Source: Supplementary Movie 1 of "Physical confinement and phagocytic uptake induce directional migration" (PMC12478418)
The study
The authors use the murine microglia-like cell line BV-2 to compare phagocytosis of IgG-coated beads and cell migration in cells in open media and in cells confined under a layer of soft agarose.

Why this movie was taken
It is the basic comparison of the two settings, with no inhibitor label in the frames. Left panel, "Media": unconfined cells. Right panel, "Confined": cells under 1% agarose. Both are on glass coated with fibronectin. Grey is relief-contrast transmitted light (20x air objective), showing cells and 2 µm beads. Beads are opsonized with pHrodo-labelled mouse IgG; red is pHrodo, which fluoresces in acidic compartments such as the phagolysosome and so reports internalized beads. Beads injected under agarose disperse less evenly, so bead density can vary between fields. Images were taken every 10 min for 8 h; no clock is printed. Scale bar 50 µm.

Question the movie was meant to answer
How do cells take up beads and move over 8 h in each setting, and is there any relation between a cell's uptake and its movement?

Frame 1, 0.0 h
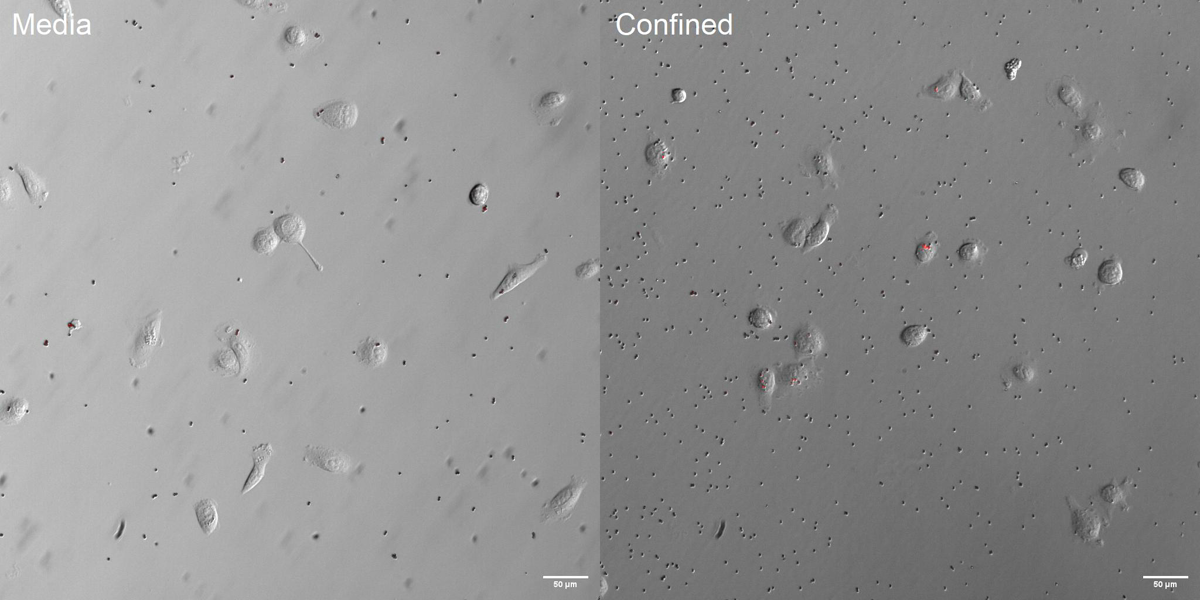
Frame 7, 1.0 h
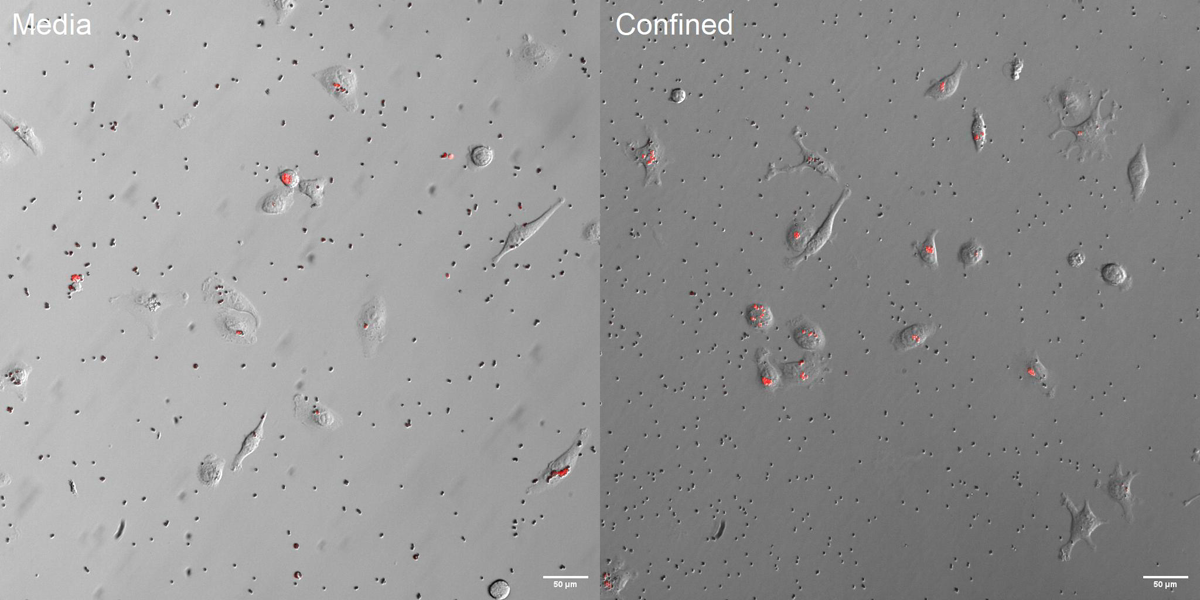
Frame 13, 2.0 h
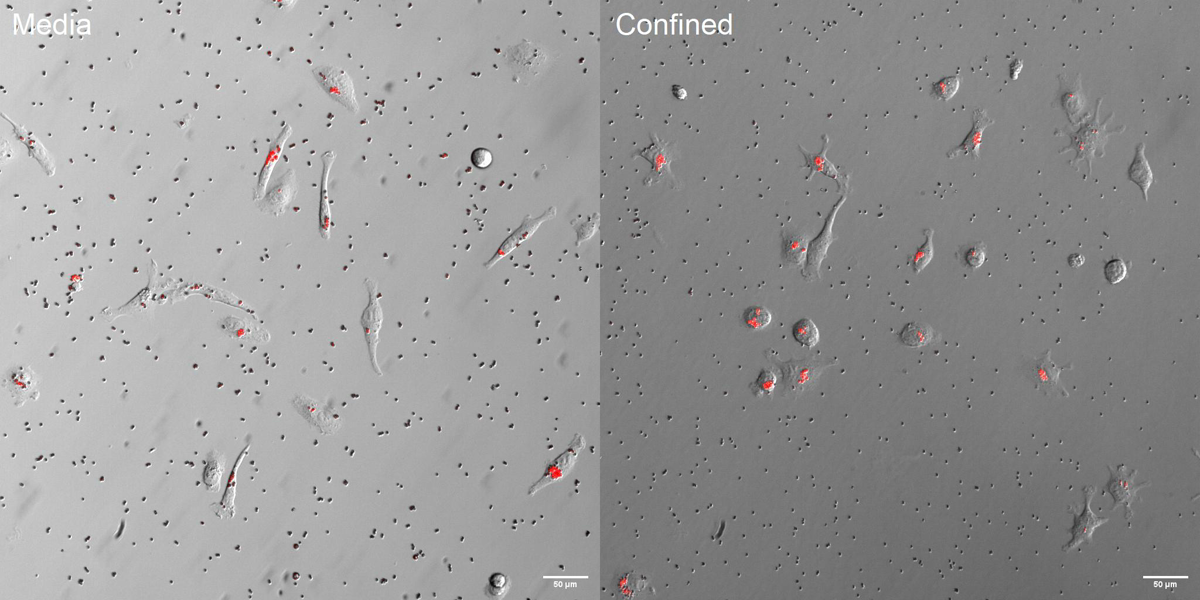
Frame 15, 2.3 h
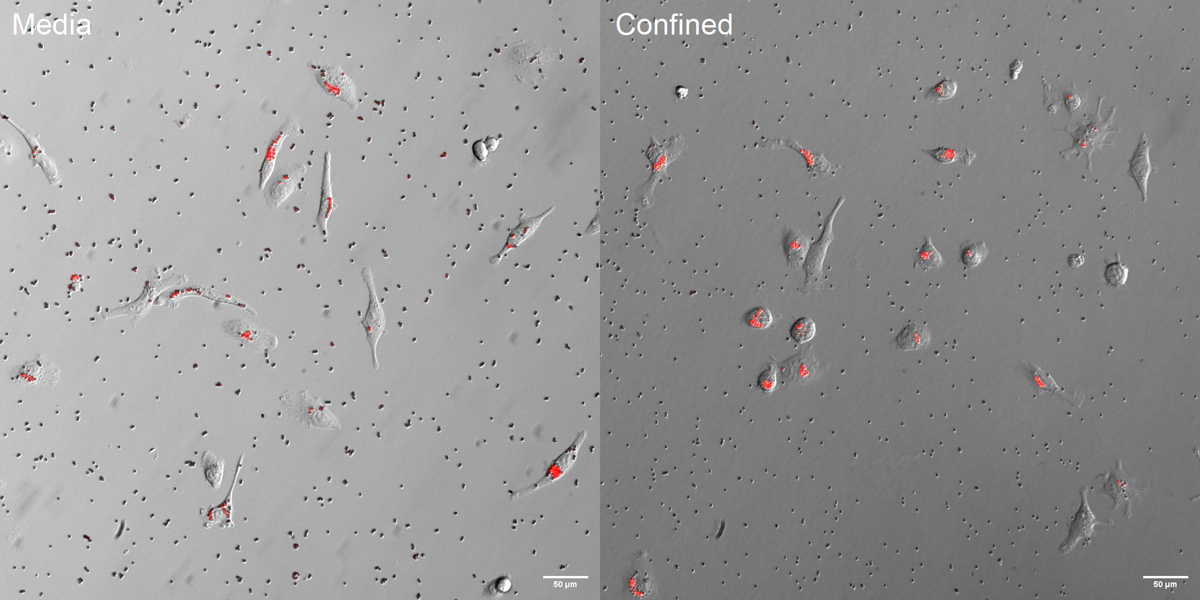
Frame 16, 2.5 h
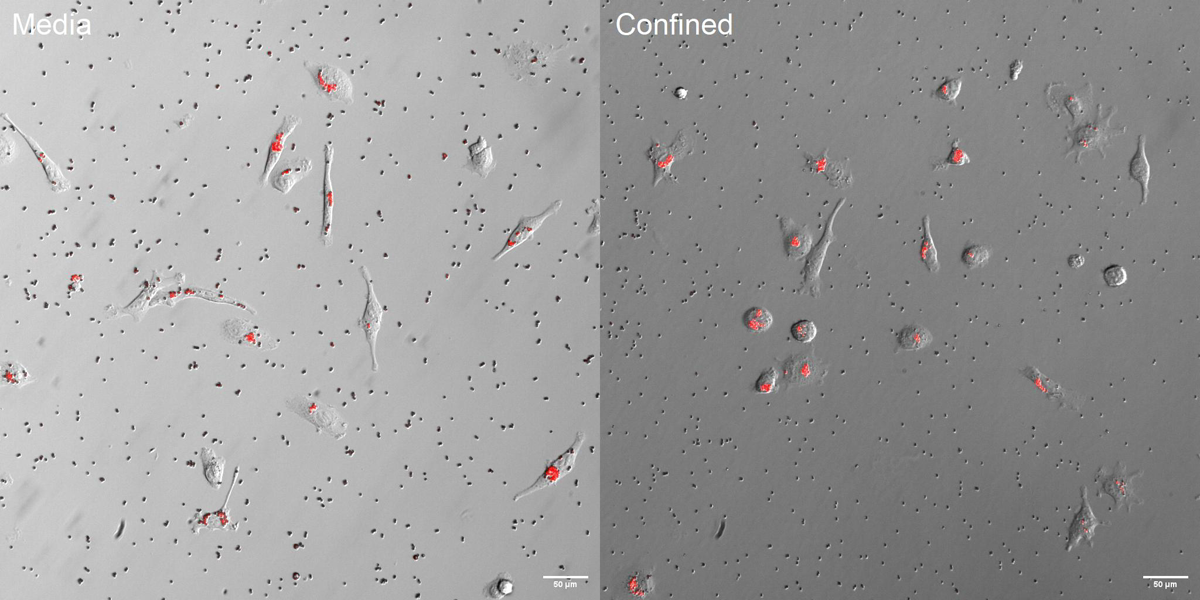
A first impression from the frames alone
Unconfined cells overtake confined cells in pHrodo almost as soon as bead supplies become equal, earlier than supply alone predicts. Earlier notes put bead densities about equal at 2–3.5 h and the crossover in total pHrodo area near 2.7 h. Ingested load accumulates over time, and acidification lags capture. The early bead surplus under agarose should therefore have kept the confined total ahead well after supplies matched. A near-simultaneous crossover suggests that unconfined cells ingest more per available bead, perhaps because they sweep more area, or that confined phagosomes acidify more slowly. This is an inference from one field pair. Unequal cell number, settling beads, clumps and display scaling could produce it.

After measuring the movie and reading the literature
Early overtaking mostly reflects access to beads
In one pair of fields, free cells overtake cells under gel in ingested-bead signal after about 2.7 hours; a rough count of how many beads each group could reach accounts for most of this, and none of five other untreated pairs (0 of 5) shows the early overtaking.

Limits first. Captures were not observed, cells were not tracked one by one, and no pH-independent label exists; the cause is therefore inferred. The early crossover is seen in 1 of 6 untreated field pairs.

In the main pair it is real. Medium first exceeds confined in red area at frame 17 (2.7 h) for thresholds of 30 and above, at 1.8-2.2 h for lower ones, and holds 2.1 times as much by 8 h. Equal bead supply falls at 3.3 h by count or 1.8 h by dark area, so the coincidence is loose. By count, cumulative field supply in medium was only about 0.6 of confined at crossover, which makes the reader's puzzle a fair one.

Whole-field supply misleads here. Under agarose, beads were sparser beside the cells than far from them from the first frame. In medium they settle evenly and go on arriving. Density within reach matched at 2-2.7 h, and medium cells covered about 1.8 times more ground by 8 h. At frame 17, three encounter estimates give medium/confined of 1.04 (sweep alone), 0.99 (with settling and starting-footprint beads) and 1.75 (with settling only), against red 1.06. No extra appetite is required, though at frame 9 red (0.78) lies above two of the three. I no longer claim lower uptake per encounter in medium, since that rested on one variant.

Other pairs count against a general advantage for free cells: 0 of 5 cross early, although bead counts crossed by 3.2 h in 3 of 5, and red lags whole-field supply at 2-4 h in 5 of 5. They also limit my own explanation. The bead-poor surround appears in 2 of 5 usable pairs and greater sweeping in medium in 3 of 5. Red per encounter at 8 h agrees within about 35% in 5 of 5, but at 2.7 h medium is higher in 2 and lower in 3 (arithmetic). Confined signal slows while nearby density stays roughly flat until late, so saturation may contribute. This medium field is also the reddest of six at 3 h.

The paper reports uneven dispersal, time-averaged matching, saturation after 2 h and more phagocytic cells when confined. I found no crossover plotted, but Figs 1, 3-6 and Supplementary Figs 2-3 were not opened. Nearest opened work outside this group shows macrophage motility limits bead removal.

Conclusion: a confirmed, field-specific crossover; greater uptake per bead is not supported, nor strictly excluded. What remains is a caution: time-averaged field counts do not equate a settling and a fixed bead supply.

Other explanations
(a) More uptake per available bead in unconfined cells, about 15%. For: whole-field supply ratio only about 0.6 at crossover; small excess at frame 9; at frame 17 red per encounter is higher in media in 2 of 5 usable pairs (main 16 vs 15, blebbistatin-movie DMSO 22 vs 16). Against: lower in 3 of 5 (FN 4 vs 10, Water 5 vs 15, cytochalasin-movie DMSO 5 vs 10; arithmetic); red ratio is below whole-field supply ratio at 2, 3 and 4 h in 5 of 5 other untreated pairs.
(b) Slower acidification under confinement, about 5%, untested without a pH-independent label. Against: confined is redder at 1 h in 6 of 6 untreated pairs, though it also had more beads then in 6 of 6; Fig. 2D-F shows no phagosome difference.
(c) Saturation of confined cells, about 30% as a contributor. For: red slows after 3 h while near density stays roughly flat until late (13.7 at frame 1, 14.3 at frame 25, 11.0 at frame 49), which also counts against progressive local depletion; the authors state saturation. Against: newly swept ground slows too (63k px at frame 17, 97k at frame 49); the Water confined field goes on from 2906 to 4466 px.
(d) Threshold and bead-count definition: shifts red by 1.2 h and supply by 1.5 h; cannot remove the 8 h twofold difference.
(e) Field or run variation, likely in part: this media field is redder at 3 h (1547 px) than 5 of 5 other untreated media fields (102-956 px). Display scaling across movies is unknown.

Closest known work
Nearest opened: PMC8963880 (Paterson and Lammermann, passages): macrophage shape and motility govern bead removal by a network in 3D gel. Same: reach limits uptake. Differs: other cells, PS beads, no settling supply, no open/confined comparison. PMC12478418 (source, opened) and PMC12486203 (Biology Open version, passages): same assay, uneven beads, saturation after 2 h, more phagocytic cells when confined; no crossover in the parts read. PMC3012653 (ISDD, not opened, abstract opening only): settling sets delivered particle dose in culture. Left as new: only the measured bead-supply mismatch (settling versus fixed) in this assay and its effect on when the totals cross.

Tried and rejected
First cell mask caught bead clumps; larger opening better but imperfect. Bead matching between frames was too noisy to count captures: only 50-70% matched within 3 px from 1 h on in the confined field (39% at frame 1). A parallel run returned nothing. CK-666 movie DMSO pair excluded from the encounter estimate because its confined mask missed most cells (8k px); the blebbistatin-movie DMSO media mask is also small (16k vs 47k px) and may miss cells. Dropped: my earlier claim that media cells gain less red per encounter, because it depends on adding settling while leaving out beads in the starting footprint.

